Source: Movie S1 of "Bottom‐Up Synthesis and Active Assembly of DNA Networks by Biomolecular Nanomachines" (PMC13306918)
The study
The authors work in a cell-free system. Primer and template DNA is attached to microtubules by click chemistry, Φ29 DNA polymerase extends the DNA by rolling circle amplification, and the microtubules are put into a flow cell coated with the motor protein kinesin. They ask what the polymerase and the motor, acting one after the other, do to the arrangement of the DNA.

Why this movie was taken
It is the basic view of microtubules on the kinesin-modified surface with ATP present. It is a confocal time series with red (microtubules) and green (DNA) channels merged in a single panel; a title card comes first. The text cites it for DNA-tethered microtubules, but the movie legend does not say whether these filaments carry DNA, or for how long it was amplified. Images were captured every 3.3 s and are played at 7 per second, so file frames repeat. No clock or scale bar is visible in the frames supplied, and the species of the tubulin is not given.

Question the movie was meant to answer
How do microtubules behave on a kinesin surface with ATP, individually and where they meet one another?

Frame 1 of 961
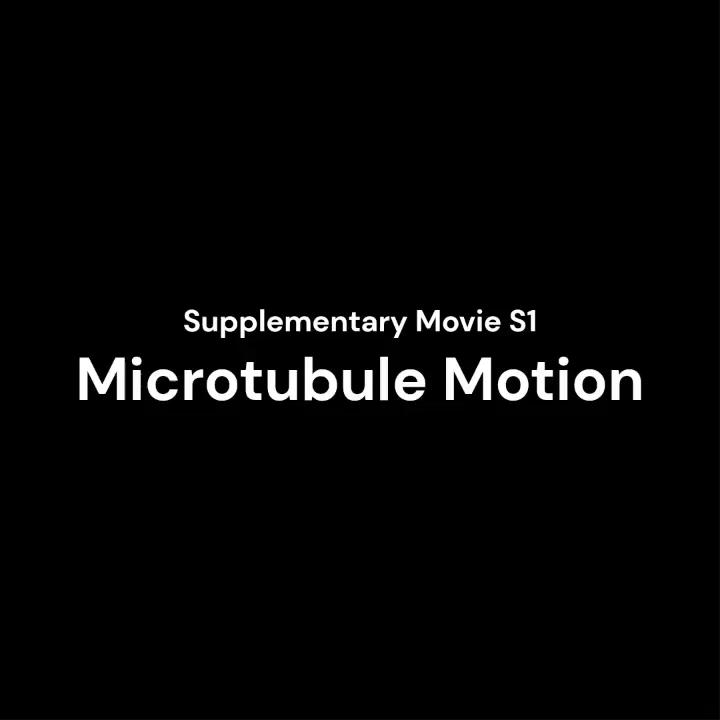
The system is a gliding assay rebuilt from purified parts: microtubules lying on a bed of surface-bound kinesin, with ATP as fuel. Each microtubule is a polar polymer of tubulin, probably chemically stabilised here so that it neither grows nor shrinks. In other work, conventional kinesin takes 8 nm steps toward the plus end, using about one ATP per step. Because the motors are fixed to the surface, the filament moves instead, with its minus end leading. Such filaments typically travel at several hundred nanometres per second, so one could advance a micrometre or two between images taken 3.3 s apart. The leading tip searches for the next motor, and its thermal bending steers the path.

The movie tests how single filaments travel and whether they cross, deflect or align when they meet. In the wider study, microtubules carry DNA lengthened by Φ29 polymerase. Long strands could add drag, hinder motor binding or link neighbouring filaments, but the legend does not say whether these filaments carry DNA; the DNA channel may help settle that.

The state of the system cannot be judged yet: this frame is only the title card, "Microtubule Motion". Filament density, order and movement remain unknown until the first image of the surface.

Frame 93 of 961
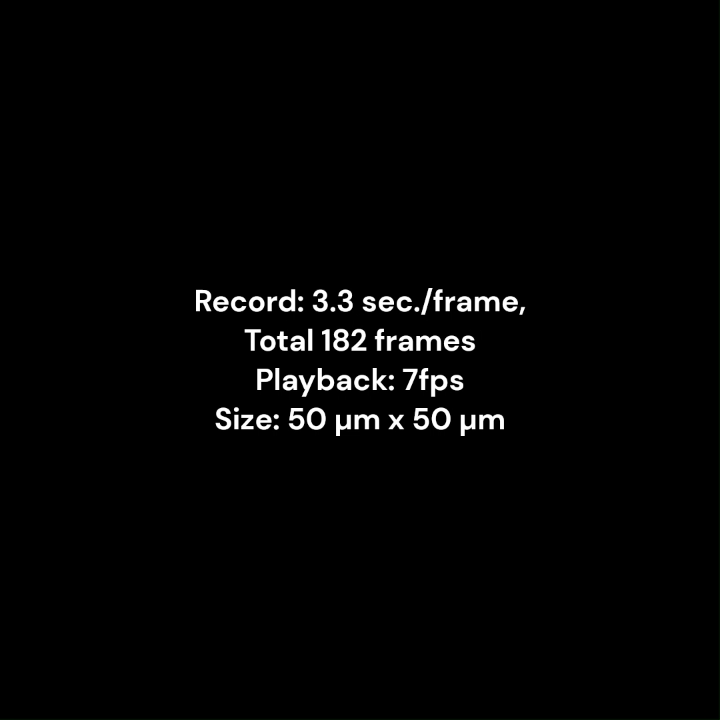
The microtubules have not come into view yet, so nothing can be said about how they behave; this second card only sets the scale on which the kinesin-driven motion can be judged. It gives 182 images at 3.3 s each, about 10 minutes of motor activity, over a surface 50 µm across, played about 23 times faster than life.

If kinesin drives these filaments at around 0.5 µm/s, a typical figure from other gliding assays and not a measurement here, a microtubule would cross the field in about 100 s, or some 30 images. Over the whole recording it could travel roughly 300 µm, so most filaments would leave and be replaced by others, and each patch of surface could host many meetings. Sampling should be fine enough to follow a filament through a collision, though the contact itself, with a tip bending or climbing over a neighbour, may fall between images.

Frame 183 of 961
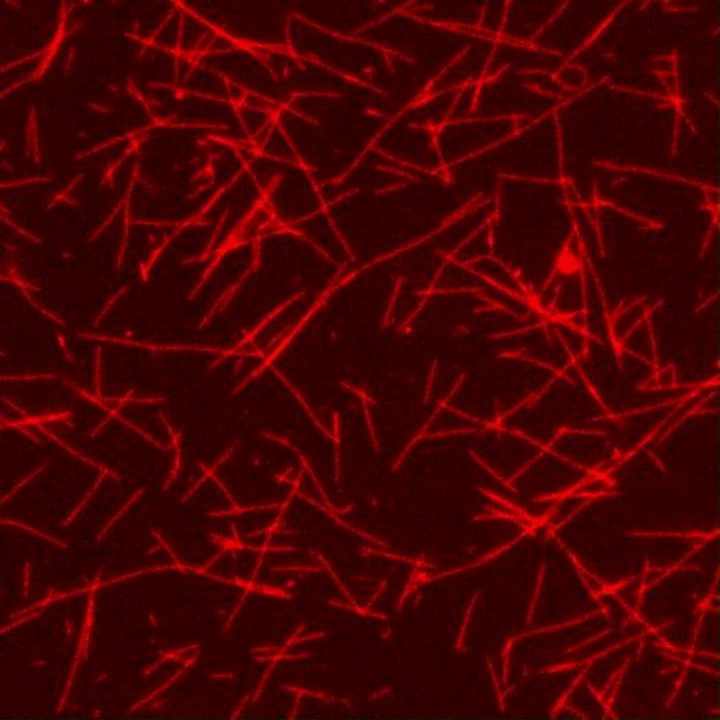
The microtubules now come into view as a crowded but globally disordered layer, apparently at or near the first image, so this is the starting state against which gliding can be judged. Most are nearly straight over roughly 3 to 10 µm, as expected of stiff tubes with a persistence length of millimetres, and they point in all directions. A small loop, about 2 µm across, is an exception: bending a microtubule that tightly takes far more than thermal energy, so pinning while motors pushed, or a lattice defect, is plausible.

Some filaments already lie together, as brighter tracks over 15 µm long whose ends fray into separate filaments, and as star-like clusters. Earlier gliding and alignment, sticking during landing, DNA links or simple overlap could each explain these; light microscopy cannot separate 25 nm filaments lying side by side.

No clear DNA-channel signal accompanies the microtubules, leaving their DNA load unresolved. One still cannot show movement or polarity.

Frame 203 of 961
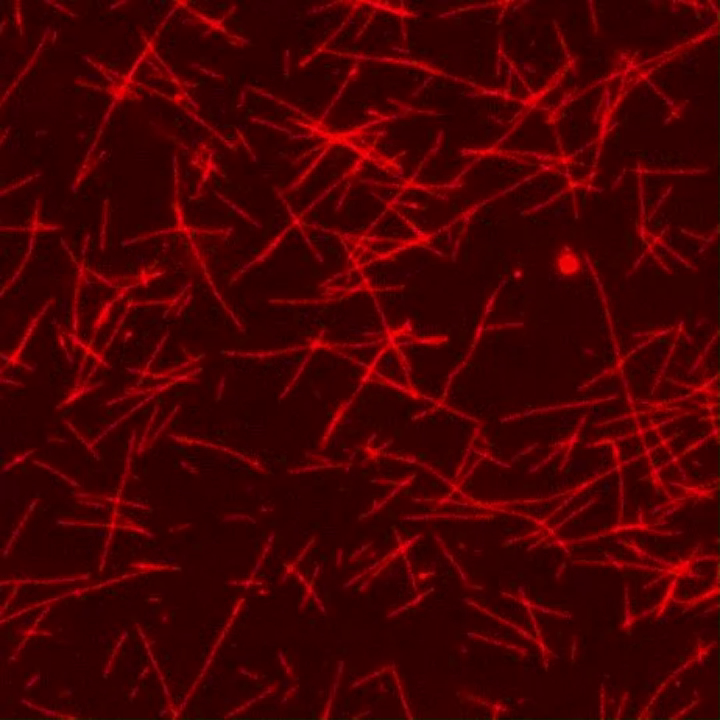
Kinesin is now clearly driving the microtubules. Over roughly 16 s, filaments travel mostly along their own length in many directions, while a bright aggregate stays put, so this is not stage drift. One long filament advances about 10 µm, close to 0.6 µm/s and similar from image to image. That fits several motors sharing the load, and the leading end should be its minus end if this is plus-end-directed kinesin.

That filament reaches the long oblique track, crosses it at a steep angle and keeps its heading. In other gliding assays a tip can climb over a neighbour by briefly losing contact with motors beneath it, probably the case here.

The oblique track frays and its members separate, the cluster beside the aggregate disperses, and new crossings form elsewhere. This favours transient overlap over firm sticking or DNA links for many of the starting clusters. The small loop is gone from its place, so it was not permanently pinned. No common direction has emerged.

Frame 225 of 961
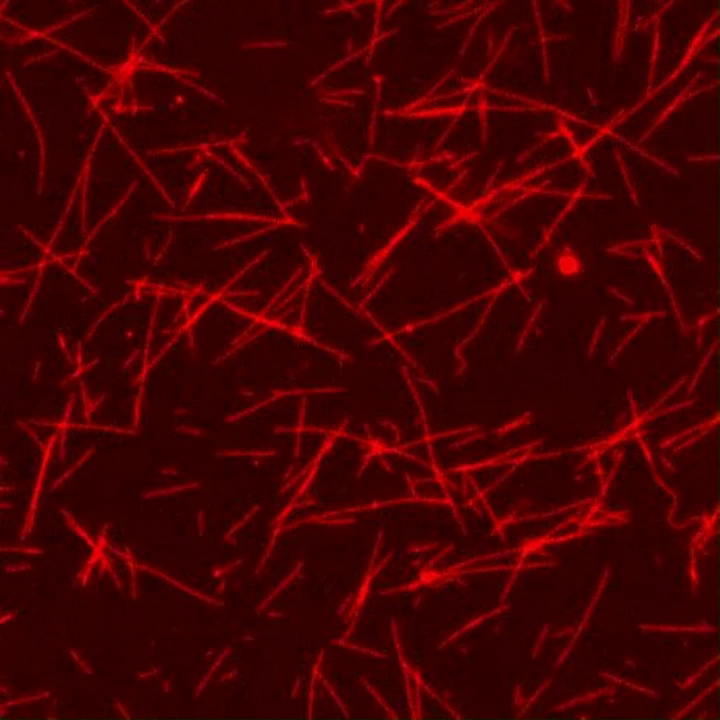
Kinesin keeps carrying the microtubules along their own axes, but two filaments now show what happens when one part is held back. In the lower right, a long microtubule advances its trailing end about 10 µm in roughly 16 s, again near 0.6 µm/s, while its front folds into a sharp hook. Motors behind are probably still pushing after the tip has snagged on a dead motor, surface defect or neighbour, so compression buckles the shaft. Near the small bright spot, the lower part of another filament crumples into a zigzag, perhaps for the same reason. Both support pinning as a source of the tight loop seen at the start.

The star-like cluster in the upper centre splits as two groups slide apart, each along its own axis. Shared contact therefore did not bind them durably, although members of each group stay near-parallel for several images. Headings remain mixed across the surface, and DNA signal is still not evident.

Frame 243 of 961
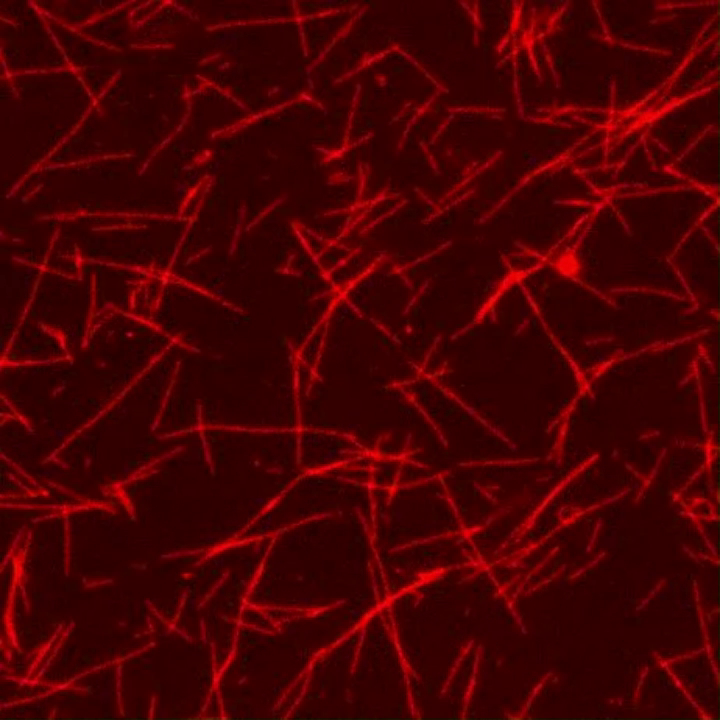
Kinesin keeps the microtubules gliding through a crowded junction, and at least one earlier deformation has proved reversible. A long filament beside the large aggregate slides along its own axis toward the lower right, covering roughly 6 to 8 µm in about 14 s (0.5 to 0.6 µm/s), without turning where it crosses its neighbours. The aggregate stays fixed while filaments gather over and beside it, and a short bright bundle still lies across the small fixed spot next to it. Some filaments clearly pass, but whether either object delays others is not settled yet.

The filament with the zigzag end has straightened and moved up toward the junction. That end therefore looks like its trailing part, so I would revise my earlier reading: it was probably held briefly, then released and drawn straight by motors farther forward. A small loop now lies near the former hook; it may be the same filament curling, but I cannot follow it continuously.

Filaments also crowd along the upper-right oblique track, which could be partial alignment or merely shared traffic. Elsewhere headings remain mixed.

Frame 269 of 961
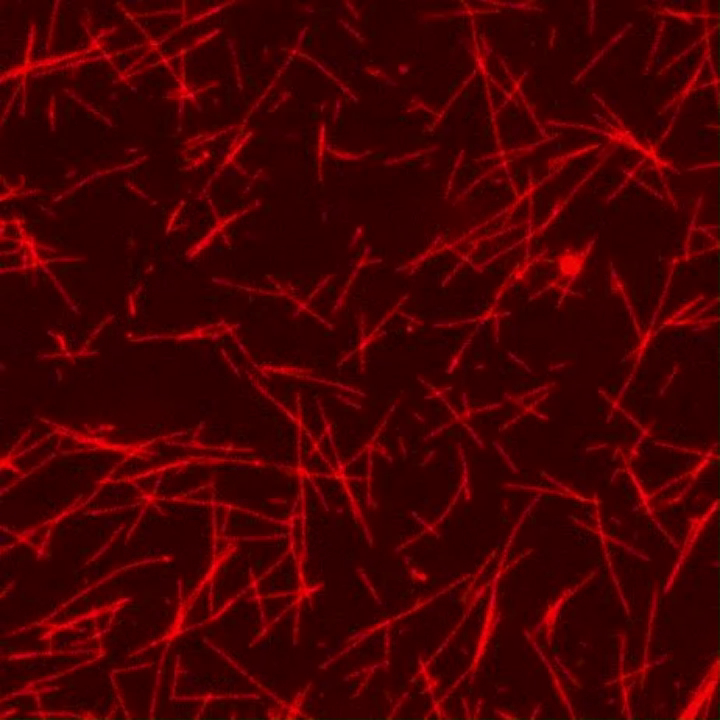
Kinesin is driving two long microtubules that show how a path is set at the tip and then followed by the rest of the filament. The long, nearly horizontal filament left of centre advances leftward at about 0.6 µm/s. Its tip turns toward the lower left, and over roughly 20 s its shaft threads through the same bend. The motors behind the tip probably hold the shaft to its track, so only the short, free leading segment can choose a new direction. A second filament glides downward and straightens as its tail leaves an earlier curve; it crosses the first steeply without turning.

The upper-right oblique track opens into separate, near-parallel filaments that appear to head toward the lower left. Shared traffic now fits better than lasting attachment, although a thick, bright bundle entering at the lower-right corner could be truly associated filaments. The aggregate remains fixed, the surface as a whole stays disordered, and no DNA signal is evident.

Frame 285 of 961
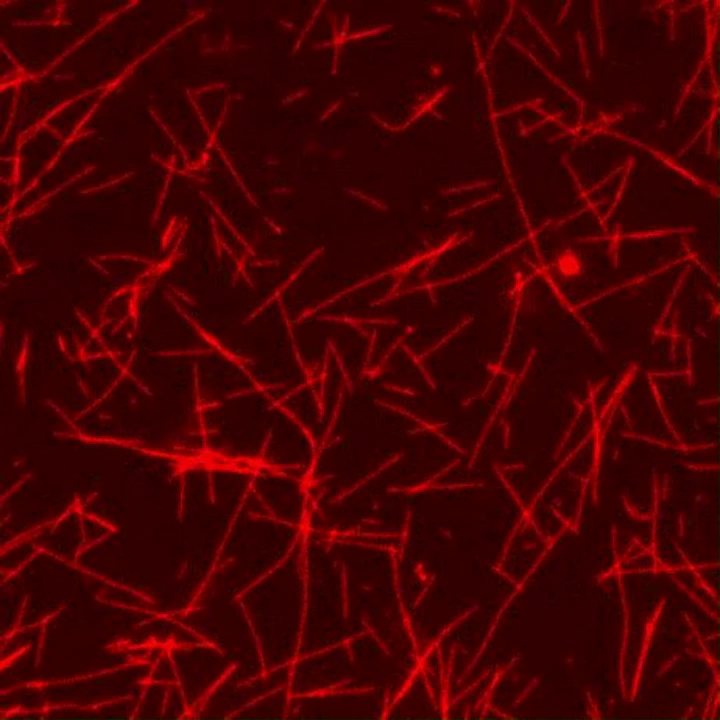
Kinesin is now gathering neighbouring microtubules into a dense local band, the strongest sign of alignment so far. Left of centre, loosely spread, near-horizontal filaments converge over about 12 s into a bright core roughly 6 µm long. The left fringe closes in while the right side advances little, so arriving filaments may be piling up against slower ones. Steric crowding or DNA links could contribute, but overlap of passing filaments would look the same, and the DNA channel still shows no clear signal. Steep crossings persist through the core, so alignment is not the only outcome.

Just to its right, a long filament coming down from the upper left bends into the near-vertical track. Its tip was probably deflected at contact and then guided by motors along the occupied path. Beside the aggregate, another long filament keeps gliding downward across several neighbours.

The corner bundle has now largely slid out of the field. Above it, a short, bright bundle glides toward the lower left as one unit, about 8 µm in 13 s (near 0.6 µm/s), without spreading. Filaments with the same polarity and speed could keep together this way without being linked.

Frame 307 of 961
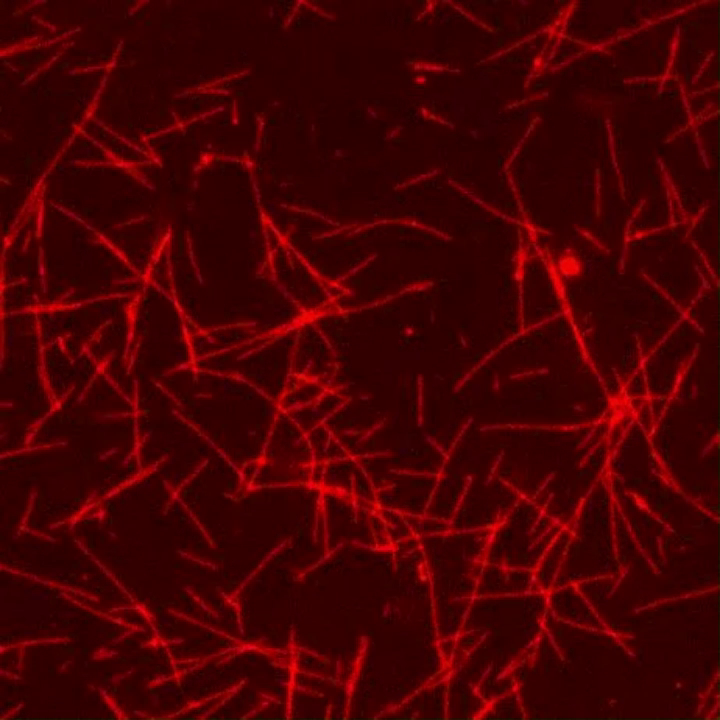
Kinesin pulls the dense band apart almost as soon as it formed, which argues against durable attachment. Over about 17 s its bright core left of centre loosens. Some members fan away at an angle and others slide rightward, leaving separate filaments and a looser set of crossings. My earlier note therefore gave the band too much weight as a sign of alignment; converging traffic explains it better, although brief sticking or weak DNA links that motors can overcome remain possible.

Where the core was, one filament bends into a tight U for a few images and shrinks to a short arc that ends at a small, fixed bright spot. A faint spot lay there before the band arrived, so it may be an attached piece that snagged the filament while motors kept pushing.

Meanwhile, filaments gather elsewhere. Above the old core, several slide at shallow angles into a near-parallel group, while others form a star of mixed headings beyond the aggregate. The long filament passing the aggregate feeds into that star, its tail advancing about 9 µm, near 0.6 µm/s. Gathering and dispersal thus coexist without global order, and DNA signal is still not evident.

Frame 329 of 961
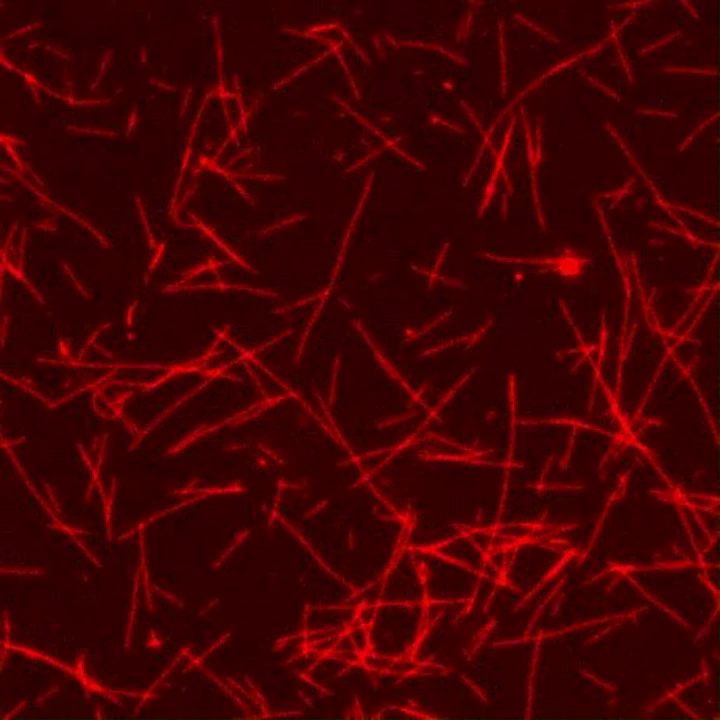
Kinesin keeps forming and dissolving crowds, while well-supported filaments pass straight through them. One long microtubule advances steadily upward through the gathering at lower centre, its tip gaining about 10 µm in roughly 17 s (near 0.6 µm/s) and crossing near-horizontal neighbours without being captured.

A knot builds in that gathering, beside a small bright spot that stays fixed, and lasts about 10 s before its members spread, mostly to the right. A long oblique filament feeding in from the upper left now ends at a sharp corner there, where it either bends or simply meets another filament. A local obstacle delaying tips would explain the pause; weak DNA links are not excluded, but no DNA signal is evident.

The shallow-angled group moves left and fans apart, with one filament curling into a small loop. The star beyond the aggregate loosens, and another crowd forms near the bottom. A filament also runs into the aggregate and seems to emerge beyond it; whether it sticks is not yet clear.

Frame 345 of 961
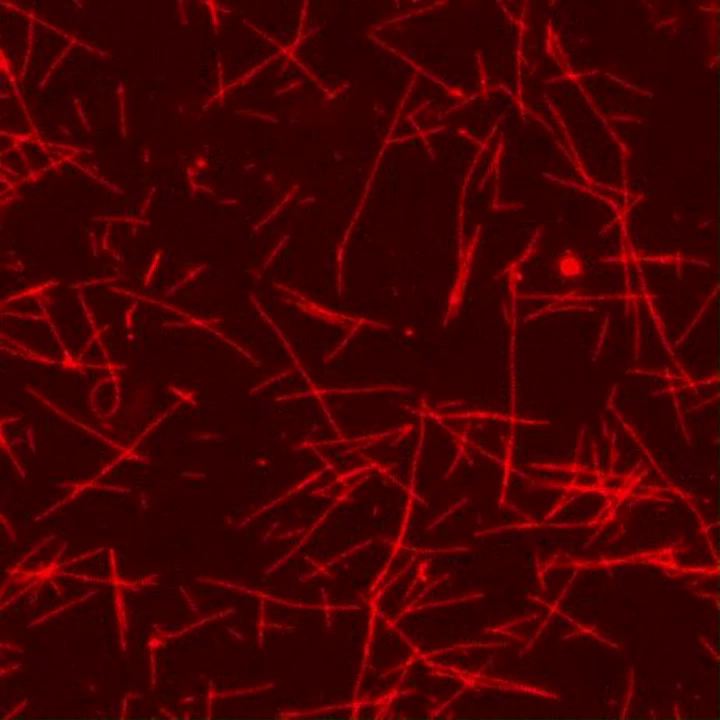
Kinesin settles the question left at the aggregate: it carries the filament straight through and out the far side. The filament's tail moves about 8 µm in roughly 13 s (near 0.6 µm/s) while the aggregate stays fixed, so any sticking there is weaker than the pull of the motors.

The lower crowds also come apart. The sharp corner opens as the upright filament glides up and the oblique one separates from it, so it was a meeting of two filaments, not a bend. A compact set of near-parallel filaments, however, travels together toward the upper right for about 10 s before mixing with near-horizontal ones. Shared polarity and equal speed could keep such filaments together without DNA links; no DNA signal is evident.

Two deformations last longer. The small loop on the left stays in place, from either local pinning or a filament circling. Beside a fixed bright spot, a long filament buckles into waves, and a short crumpled piece remains there, perhaps a snagged tail or a broken fragment.

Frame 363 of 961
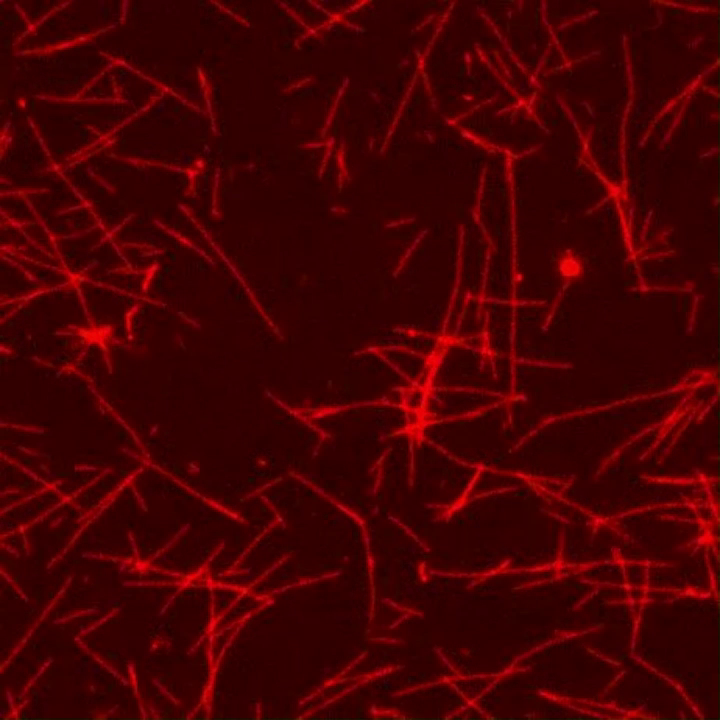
Kinesin now resolves the small loop on the left. The loop opens into a hook, then a shallow curve, and is gone within about 14 s, as expected if motors on the straighter part drew the tail out along the bend. Lasting pinning is therefore unlikely there. By contrast, a few short, crumpled pieces stay in place while neighbours glide past, which fits fragments held by inactive motors or surface defects.

In the centre, a near-vertical group slides downward by about 9 µm (near 0.6 µm/s), while the upright filament below withdraws its tail upward by about 8 µm. They appear to meet on nearly the same line, so its bright core is at least partly opposing traffic. Brightness alone therefore does not show shared polarity or bonding.

To the lower right, a near-parallel sheaf emerges from a mixed crowd and moves toward the upper right, fanning slightly; common heading is enough to explain it. Near the vanished loop, a compact star has just gathered, its stability untested. DNA signal is still not evident.

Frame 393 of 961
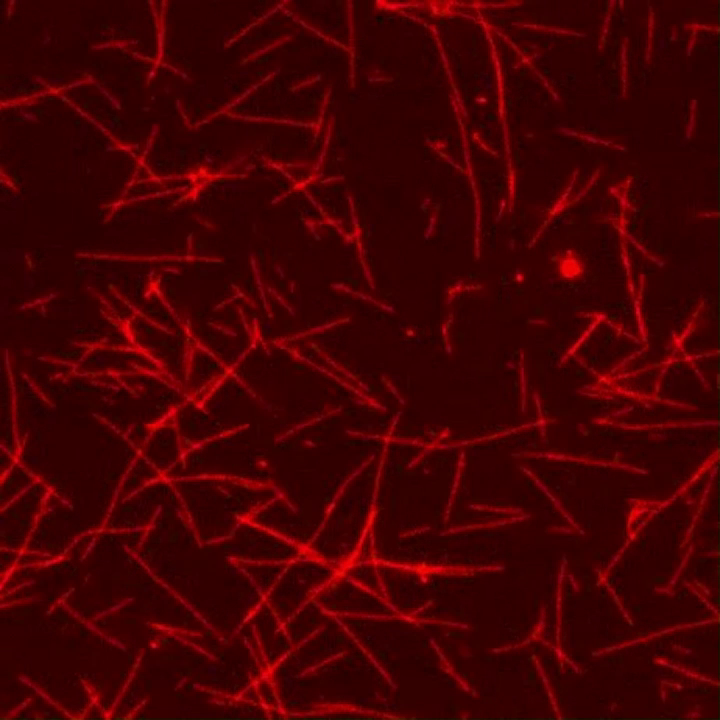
Kinesin dissolves the compact star near the vanished loop within about 4 s, so that gathering was brief crowding rather than a durable junction. The central band also comes apart, because its members have opposite headings. Over about 23 s its near-vertical group continues downward, loosening as it goes, and appears to feed a new bright crossing at lower centre. Beside it, the long vertical filament withdraws its tail upward by about 15 µm (near 0.65 µm/s). Each filament's polarity, not its neighbours, therefore seems to set its direction.

The near-horizontal filaments at lower centre slide leftward past the small fixed spot, drawing their right ends in by about 10 µm, so that obstacle does not stop them. A crumpled piece at upper left likewise stays while filaments gather around it. At lower right, a sharp corner gives way to a small closed loop against a long filament, perhaps a snagged tip buckling under pushing motors, though crossing filaments could look similar.

The parallel sheaf has left the field. Order remains local and brief, and DNA signal is still not evident.

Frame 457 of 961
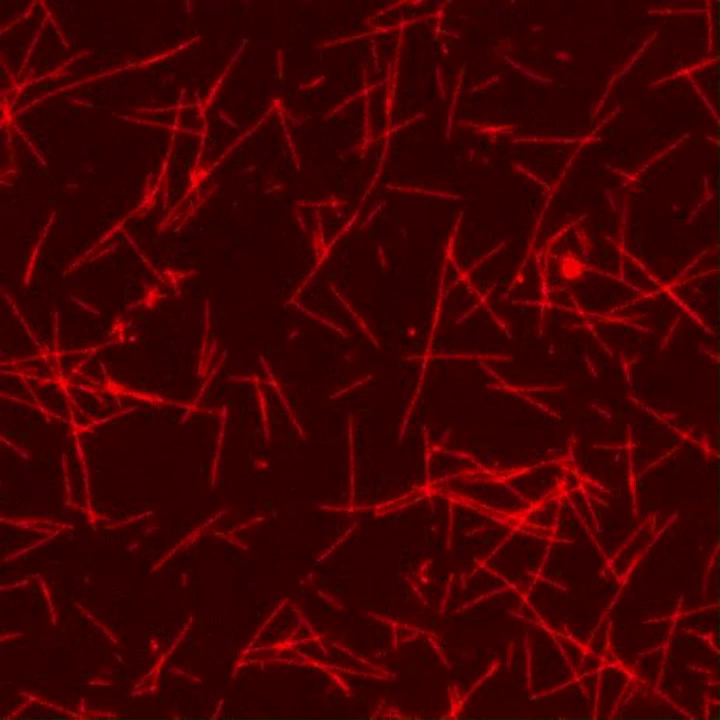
Kinesin carries the near-horizontal lower-centre microtubules leftward as a loose, near-parallel band that keeps its shared heading for about 25 s, longer than most gatherings so far. The band slides roughly 10 µm and crosses steep filaments in a bright knot. It then disperses within about 16 s, leaving a sparse patch. Common polarity and similar speed could explain both its persistence and its clean breakup; weak DNA links remain possible, but DNA signal is still not evident.

A long filament at upper centre curves from oblique to near-vertical, its shaft following its tip upward at about 0.6 µm/s. This unchanged pace suggests that ATP is not yet limiting.

The crumpled pieces at upper left stay put while the crowd around them leaves, which strengthens the case for fragments held by inactive motors or surface defects. The small closed loop at lower right is gone, so it was not lasting. A new mixed crowd forms right of lower centre, its stability untested, and the surface remains globally disordered.

